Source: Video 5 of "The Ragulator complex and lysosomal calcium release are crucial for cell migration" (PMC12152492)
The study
The authors ask how lysosomes, and the calcium they release through the channel TRPML1, relate to the movement of immune cells. They use drugs that activate or block TRPML1, with human cell lines and mouse dendritic cells.

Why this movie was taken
It shows the drug-treated condition; a separate movie shows cells given only the solvent DMSO. Dendritic cells grown from mouse bone marrow and treated with LPS were labelled with LysoTracker Red DND-99 (red, marks lysosomes) and treated with MLSI-3 (16 µM), a TRPML1 antagonist, for 2 h before and during filming. They are in a 3D type I collagen gel in a chemotaxis chamber with CCL19, an attractant, on one side; which side is not marked. The grey background is probably transmitted light (not stated). Single panel, confocal time-lapse, 1 min between images, 21 frames. No clock is printed. The white bar is unlabelled; the related figure gives 30 µm.

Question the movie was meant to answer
Where is the lysosome signal within dendritic cells in the collagen gel when TRPML1 is blocked?

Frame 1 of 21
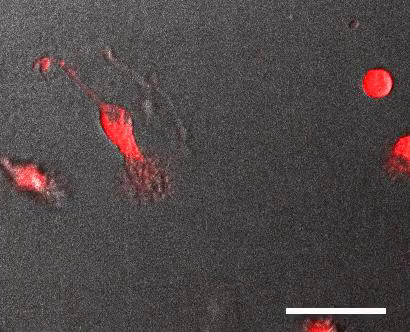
These are LPS-matured dendritic cells, the cells that carry antigen to lymph nodes by following CCL19 through their receptor CCR7. In a collagen gel such cells typically push an actin-rich, ruffled front into the pores while myosin II contracts the rear. Earlier work on mature dendritic cells indicates that calcium released from lysosomes through TRPML1 supports this rear contractility and fast, directed migration. Here MLSI-3 has blocked the channel for two hours, so the movie asks where the lysosomes sit without that release. LysoTracker accumulates in acidic compartments, so it reports their position and acidity, not calcium.

The central cell is already polarised, about 60 µm long. Its lysosome signal packs the cell body, where it is too dense to resolve single organelles, and continues as patches along a thin process to a swollen tip. The broad, ruffled opposite end is only weakly labelled. That end is probably the front and the thin process a trailing tail, but one frame cannot show direction. The cell at the left edge has a similar label-rich body and pale fringe. By contrast, a round cell about 9 µm across is filled evenly, with no lysosome polarity; it may be non-migratory or unhealthy.

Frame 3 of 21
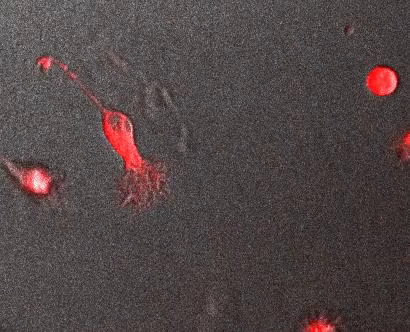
The central dendritic cell is advancing toward its ruffled end, which supports the earlier guess that this is the front and the thin process is the tail. Its body creeps forward by about 2 µm in two minutes, and the front remodels by pushing new lobes to one side, probably through actin polymerisation. The tail tip stays in place, so the process between them stretches by about 2 µm. The rear is therefore not retracting at this point, as might be expected if blocking TRPML1 weakens myosin II contraction, but an adhesive or snagged tail would look the same.

Lysosomes still fill the body, reach the neck behind the front and remain as beads along the tail. Two rounded, LysoTracker-poor areas at the rear of the body could be vacuoles or part of the nucleus.

The left-edge cell's body has become more compact and shifted the same way, so more of its tail is in view. The tail's far end lies outside the field, so whether it is stretching or following cannot be told. The round cell has only been displaced slightly and remains unpolarised.

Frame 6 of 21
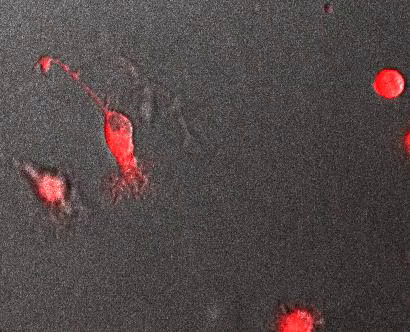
The central dendritic cell has stalled. Its front partly collapses, losing roughly 3 µm of its reach and refolding into shorter ruffles, so actin protrusion is probably being outpaced by retraction there. The body advances less than 1 µm and the tail tip stays anchored. Small projections appear where the tail joins the body, which may mean protrusion is no longer confined to the front. Lysosomes still pack the body up to the base of the front, and beads persist along the tail. The two LysoTracker-poor areas now look like one, so a lobed nucleus, merging vacuoles or a focus change are all possible.

The left-edge cell behaves differently: it first extends a forward lobe, then its body jumps about 4 µm in the last minute and its tail follows. Rear retraction is therefore still possible with MLSI-3, so the central cell's fixed tail cannot be read simply as TRPML1 block. This cell's label stays in the body, with little in the tail. The spiky cell at the lower edge also moves, by about 6 µm.

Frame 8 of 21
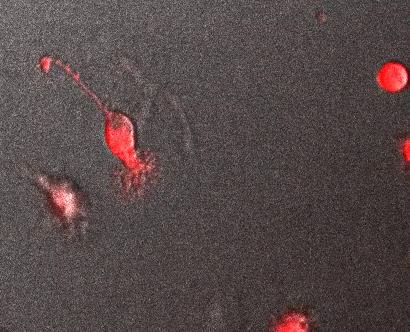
The central dendritic cell remains held at the rear, but its front is turning. The ruffles shrink on one side and extend on the other, moving about 2–3 µm sideways while the body barely advances. Actin protrusion is therefore still active but yields little net movement. Densely labelled cytoplasm now tapers into the base of the new side of the front, so lysosomes are probably being carried into the neck, although still excluded from most of the ruffles. The tail tip rounds up without releasing. The projections at the tail-body junction disappear, so they were short-lived. One LysoTracker-poor area persists at the rear of the body, fitting a nucleus but not ruling out a vacuole.

The left-edge cell keeps moving at roughly 2–3 µm per minute, its tail following. MLSI-3 therefore does not abolish coordinated movement in every cell. Its strongest LysoTracker signal is still in the body, but that signal has dropped by about a third in two minutes while the central cell's is unchanged. The cell's outline blurs at the same time, so it is probably moving out of the focal plane rather than losing acidity, and its lysosome placement is becoming unreliable. The round cell shifts without changing shape, probably passively.

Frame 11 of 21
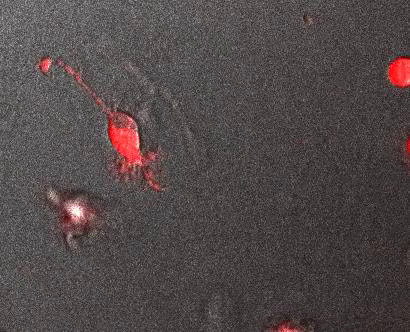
The central dendritic cell's front is breaking up into competing protrusions. The ruffles first spread into separate branches; the branch nearer the neighbouring cell then shortens, while one on the opposite side persists and thins into a finger about 8 µm long. Short projections also reappear where the tail joins the body, so protrusive activity is returning at the rear as well. Actin is probably still building protrusions, but the body gains less than 1 µm. The neck shortens and widens, and the densely labelled cytoplasm now ends bluntly at the front's base. Some LysoTracker signal enters the new finger, so exclusion from the front is incomplete. Within the body, lysosomes mostly lie ahead of the persistent pale zone; if that zone is the nucleus, most lysosomes are in front of it. The tail straightens and its label becomes faint beside the fixed tip, as it was in the first frame, through thinning, a focus change or possibly a break.

The left-edge cell slows to about 1.5–2 µm per minute. Its trailing tail shortens to a stub, so its rear still retracts, while its body rounds and sends out a side process, perhaps as it reorients. Its label keeps fading and blurring as it leaves focus.

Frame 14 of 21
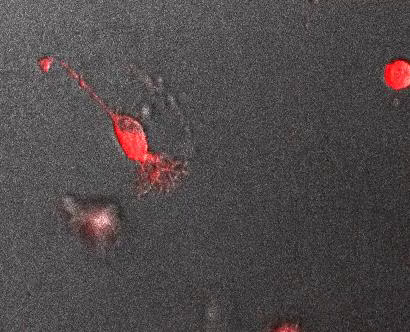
The central dendritic cell has resolved its competition between protrusions. The ruffles near the neighbouring cell withdraw while the finger on the other side broadens, and within two minutes both are replaced by one fan-shaped front. Actin assembly has probably become concentrated on the winning side, and the body now follows by about 1–2 µm. A patch of LysoTracker signal sits inside the fan, joined to the body by a narrow labelled neck, so some acidic organelles do enter the front. Most still pack the body ahead of the pale rear zone. The tail tip stays fixed and the process thins, so the front is advancing without rear release. The label beside the tip returns and then drops out again, so thinning or focus is a likelier reason than a break, though a break is not excluded.

The left-edge cell withdraws its side process, extends a lobe forward, then moves its body about 3–5 µm in the last minute, its tail stub following. This repeats its earlier extend-then-pull cycle, supporting intact rear retraction in at least this MLSI-3-treated cell.

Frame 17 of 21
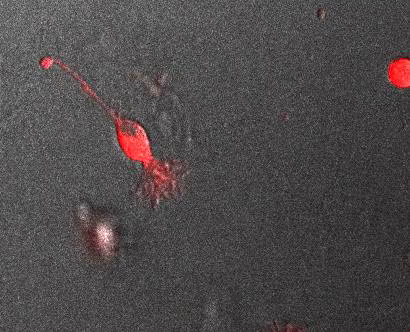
The central dendritic cell is still pushing forward against a held rear. Its body advances about 1.5–2 µm in three minutes while the tail tip barely moves and rounds into a bead. The tail is now continuously labelled up to that bead, so the earlier gap was probably thinning or a focus change rather than a break. The rear therefore remains physically attached, either through adhesion or through weak contraction.

The fan first widens to both sides, then gathers into a narrower front with a spike pointing ahead, probably as actin assembly shifts between ruffles. The LysoTracker patch in the fan spreads out and dims, then strands reappear at its core. Acidic organelles thus continue to occupy the front's base, but most still pack the body ahead of the rear pale zone, which stays in place as a nucleus would.

In the neighbouring cell, the tail stub and the body each move about 5 µm, mostly in the first two minutes. The rear keeps pace with the body, again showing rear retraction under MLSI-3, and the body narrows. This cell is now well out of focus, so its label says little about where lysosomes lie.

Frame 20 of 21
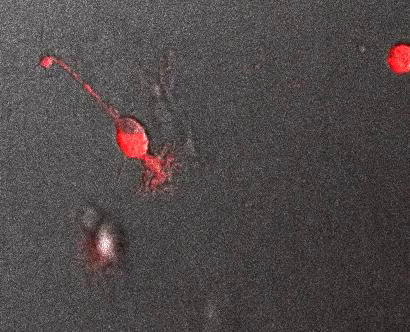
The central dendritic cell lunges and then loses ground, while its rear stays fixed. The front first reaches about 2 µm further along the cell's axis, drawing the neck out thin behind it, then pulls back about 6 µm in the last minute. The body becomes rounder, its front end recoils about 1–2 µm, and its rear hardly advances. Tension between the anchored tail and a weakly gripping front could explain this, as could contraction of the body itself. Short projections appear again at the tail-body junction and fade; the tail tip does not move.

Acidic organelles keep exchanging between neck and front: LysoTracker signal gathers at the far tip of the extended front, then forms a thick strand from the neck through its core a minute later. Organelle transport, cytoplasmic flow or focus could each contribute. Most signal remains in the forward body, now sharply bounded by the pale rear zone, consistent with a nucleus displacing lysosomes.

The neighbouring cell extends a faintly labelled forward lobe, and its body follows by about 3 µm; the tail stub moves slightly less, so rear retraction lags a little this time.

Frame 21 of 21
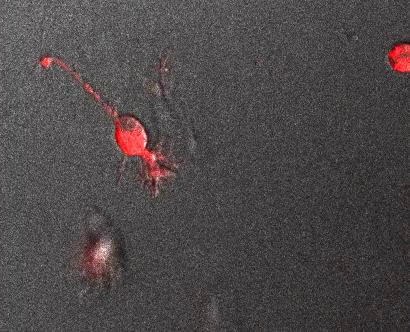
The central dendritic cell ends the movie still tethered at the rear, its front splitting into competing protrusions again. Within a minute the fan resolves into narrower spikes, one ahead and others sideways, while a faint separate process becomes clearer on the body's flank facing the neighbour. Actin assembly is probably dispersed again, and the body slips back slightly rather than advancing. The tail tip has not released at any point.

LysoTracker signal now runs from the body through a bright neck into a patch at the front's core, leaving most outer spikes weakly labelled. Most acidic organelles still sit in the body ahead of the smaller pale rear zone. The well-resolved cell in the DMSO movie shows the opposite order: a compact lysosome cluster behind a rounded pale zone, with few labelled spots ahead of it. Other work also places the main lysosome cluster of LPS-matured dendritic cells at the rear (PMC8487646).

The neighbour's body advances about 2–3 µm, its stub following by less. The round cell, evenly filled until now, shows dark clefts in its label, perhaps from deterioration or a new focal plane. Because the two crawling cells behave so differently, linking the held tail or the lysosome placement to TRPML1 needs more cells of each treatment.

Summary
LPS-matured dendritic cells move by pushing an actin-rich front through collagen pores and pulling in the rear, probably by myosin II contraction. Other work indicates that lysosomal calcium released through TRPML1 supports that contraction, and that the main lysosome cluster sits at the rear (PMC8487646).

With MLSI-3 present, the central cell kept protruding but barely travelled. Its body gained about 7 µm by 16 min, then stopped and slipped back slightly by 20 min. Its tail tip moved less than 1 µm, so the process between tip and body stretched from about 21 to 28 µm. The front collapsed at 5 min, split into competing protrusions by 10 min, formed one fan by 12–13 min, lunged at 18 min, retracted about 6 µm by 19 min and split into spikes at 20 min.

The neighbour covered roughly 30 µm in 20 min by repeatedly extending a lobe and then pulling its body forward, with its tail following. Rear retraction was therefore possible in at least one treated cell. A round, evenly labelled cell never polarised, and its label showed clefts at the end.

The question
In the one well-resolved cell, most LysoTracker signal fills the body ahead of a pale rear zone, probably the nucleus, and reaches the base of the front (frames 6, 11, 17 and 21). Less signal lies in beads along the tail and at its tip, and variable patches enter the front (frames 11 to 21). Lysosomes are thus not concentrated at the rear of this cell. The neighbour's signal is mainly in its body early on, but the cell then drifts out of focus and loses most of its signal, so it cannot be counted for or against.

In the DMSO movie, the best-resolved cell differs. Its signal forms a compact cluster behind a rounded pale zone, with only sparse spots ahead and weak signal in the tail. The contrast fits a loss of rear clustering when TRPML1 is blocked, but it rests on one cell per movie with unknown display scaling. In both, the label is too dense to separate organelles, and it depends on acidity as well as position.

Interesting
1. The order of pale zone and lysosomes is reversed between the two cells: lysosomes ahead of it with MLSI-3, behind it with DMSO. In migrating dendritic cells the microtubule-organising centre is mainly behind the nucleus (PMC7265309), and in other cells TRPML1 calcium drives dynein transport of lysosomes toward that centre through ALG2 (PMC9670204). Blocking the channel might therefore loosen the cluster, or the centre itself may lie ahead of the nucleus here. I am moderately sure of the arrangement, less sure that the pale zone is the nucleus. A DNA dye and a centrosome marker with z-stacks, in both conditions, would test this.

2. The central cell's tail holds while its front cycles between one fan and several spikes. In the fluorescent DMSO movie the cell also stalled on a held tail, then the tail end recoiled about 20 µm in one minute and the cell travelled at roughly 2.5 µm per minute. A cell in the other DMSO movie held its tail for more than half an hour before pulling it in. A held tail is thus not unique to MLSI-3; what may differ is whether it lets go, and a 20 min movie is too short to tell. Cutting the tail with a laser would test whether release stabilises the front; a myosin II reporter and collagen imaging would separate weak contraction from adhesion or snagging.

3. LysoTracker signal repeatedly gathers and disperses within the treated cell's fan, so acidic organelles may enter and leave the front. The DMSO cell's front stays almost free of signal. Confidence is low to moderate, because flow, focus, diffuse dye or acidity changes could contribute. Faster volumetric imaging with LAMP1-GFP, with and without microtubule disruption, would distinguish these.

